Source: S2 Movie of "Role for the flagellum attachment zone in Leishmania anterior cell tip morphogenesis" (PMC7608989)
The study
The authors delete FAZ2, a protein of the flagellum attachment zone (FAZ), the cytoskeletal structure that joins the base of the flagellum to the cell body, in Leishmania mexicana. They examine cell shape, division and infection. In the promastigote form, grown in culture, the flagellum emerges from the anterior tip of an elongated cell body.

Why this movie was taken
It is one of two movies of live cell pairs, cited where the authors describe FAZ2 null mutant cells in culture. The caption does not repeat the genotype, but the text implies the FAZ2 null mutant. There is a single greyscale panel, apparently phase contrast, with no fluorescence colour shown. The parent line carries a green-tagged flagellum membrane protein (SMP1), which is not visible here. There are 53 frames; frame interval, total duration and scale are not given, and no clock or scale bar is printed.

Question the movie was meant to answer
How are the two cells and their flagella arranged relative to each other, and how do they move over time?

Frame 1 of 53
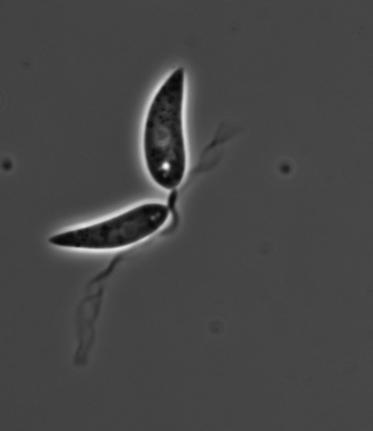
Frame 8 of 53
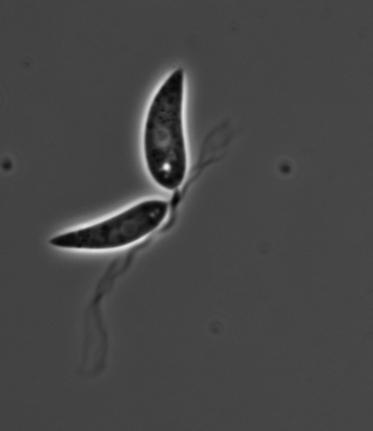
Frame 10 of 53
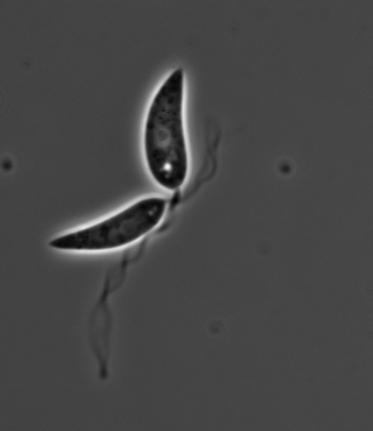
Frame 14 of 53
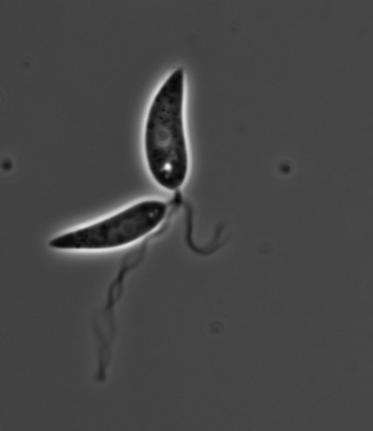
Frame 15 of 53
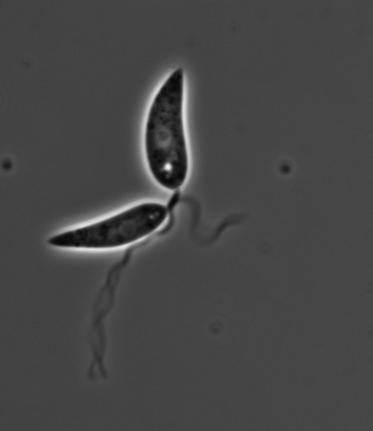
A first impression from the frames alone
Sisters stay joined at their flagellar ends by a small, durable hinge, with the flagella probably crossed. In the frames, the tapered posterior tips are free and the blunt anterior ends meet at a dark node that persists through five large swings of one flagellum. In frames 18, 31, 40 and 53 a thin strand from the lower tip meets the upper cell's strand. In frames 29, 38 and 48 that upper strand runs almost into the trailing flagellum. Established knowledge: Leishmania furrows from anterior to posterior, so late sisters usually touch at their posterior tips. Inference: a local membrane bridge holds the proximal flagella after the bodies have separated. This would make separation of the flagellar membrane a step distinct from body cleavage, and one that may need an intact FAZ. The movie has no control and cannot show what the join is made of.

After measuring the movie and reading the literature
Mutant sister cells stay joined by their flagella
In both live pairs filmed, two Leishmania cells whose bodies are already separate stay held together near the bases of their beating flagella by a small durable joint, which is the main defect the source paper itself reports for cells lacking FAZ2.

This movie cannot test what the join is made of: no membrane is resolved, no shear is applied, and there is no live parental control. What it shows is that two Leishmania promastigotes with fully separate bodies stay attached at their flagellar ends. Both bodies segment separately in 53 of 53 frames, 13-23 pixels apart. Dark flagellar material lies between the anterior tips in all 53: the node minimum never exceeds 19.5, against 67.9 or more in an empty box. One flagellum makes five large downward excursions without breaking the join; the upper cell hardly moves and the lower rocks by about 7.5 degrees, so 'hinge' is fair. S1 shows the same in a second pair, making 2 of 2 live pairs.

Two parts of the first description need correction. The join is not a fixed point: in frames 39-45 and 53 it opens into an arc, and in frames 43-45 the swinging flagellum emerges at its far end. Whether both flagella run together in the arc is unsettled: it is no wider than one flagellum, and its extra darkness is clear in frame 44, slight in 45 and absent in 43. So the claim that the flagella are probably crossed is not established; I put it at even odds.

The explanation is already in the source paper. The authors cite this movie for FAZ2-null cells connected via their flagella near the anterior tip, and say cytokinesis seemed unaffected while cell segregation failed. Such pairs make up 23.8% of the null culture and 0% of parental cells, were not observed in add-back cells, and recur in three CRISPR clones. SMP1 is on the bridge, FAZ5 and FLA1BP are at it, and SEM and tomography show a small membrane-bound intermediate. Parental sisters in the same figure touch at their posterior ends, as the first reader expected.

The first reader's mechanism goes too far in one respect. The bridge is not a normal link left uncut after division: SEM shows it as soon as the new flagellum emerges, and the authors derive it from an abnormal cell-tip extension that detaches from the body and so escapes division. The movie gives no evidence for a separate normal step of flagellar-membrane separation.

T. brucei flagellar fusion and the joined flagella of Vickermania are related but different. The observation is real, its core is the paper's headline result, and the only detail I did not find discussed, how the flagella pass each other, cannot be resolved here.

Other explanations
1) Tangled or adhering flagella without a bridge (about 0.04): for, flagella overlap in the arc, the node moves, and no shear is applied; against, the node lasts 53/53 frames in 2 of 2 pairs, parental pairs are 0%, EM shows a bridge. 2) Ordinary late cytokinesis (below 0.01): against, parental sisters in SEM touch at posterior ends, here free. 3) Flagellar fusion between unrelated cells, as in T. brucei (about 0.01): against, the connection already exists within one dividing cell. 4) Artefact or chance overlap (below 0.01): against, no duplicates and a blank-box control. 5) Crossed versus uncrossed flagella: undecided, about 0.5 each. The inner and outer sides of the arc fit uncrossed; the equal width and frame 43 darkness, which give no sign of two flagella in the arc, leave a single upper flagellum running into the trailing one (crossed) open.

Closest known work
Nearest: PMC7608989, the source (opened). Same pairs, same movie, same explanation, with the control counts and EM the first reader asked for; differs in that the bridge arises early, from the cell tip. Left as new: nothing established; only the path of each flagellum through the join is not discussed, and it is unresolved. PMC4870996 (opened, passages): T. brucei flagellar membrane fusion with protein exchange between co-cultured cells; can be reversible, and large parts of the flagella fuse. PMC7712620 (opened, passages): Vickermania, two flagella tightly connected in one normal cell, still so as cytokinesis starts. PMC4731218 (abstract only): T. brucei flagella connector, new flagellum tip to side of old. PMC6442623 (abstract only): Leishmania FAZ disruption and flagellar pocket shape; the source says FAZ5 deletion gave no obvious cytokinesis defect.

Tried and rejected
Dark-threshold segmentation found nothing or split the bodies; replaced in a check. A node measure tied to the gap midpoint missed the node in some frames (max 80); replaced by a fixed box with a blank control. Crops in a check were off-centre. Tracing each flagellum through the node failed. The width and darkness test for two flagella in the arc was mixed: no extra width, excess darkness clear in frame 44, slight in 45, absent in 43. Swings cannot be turned into a beat rate, as no frame interval is given.

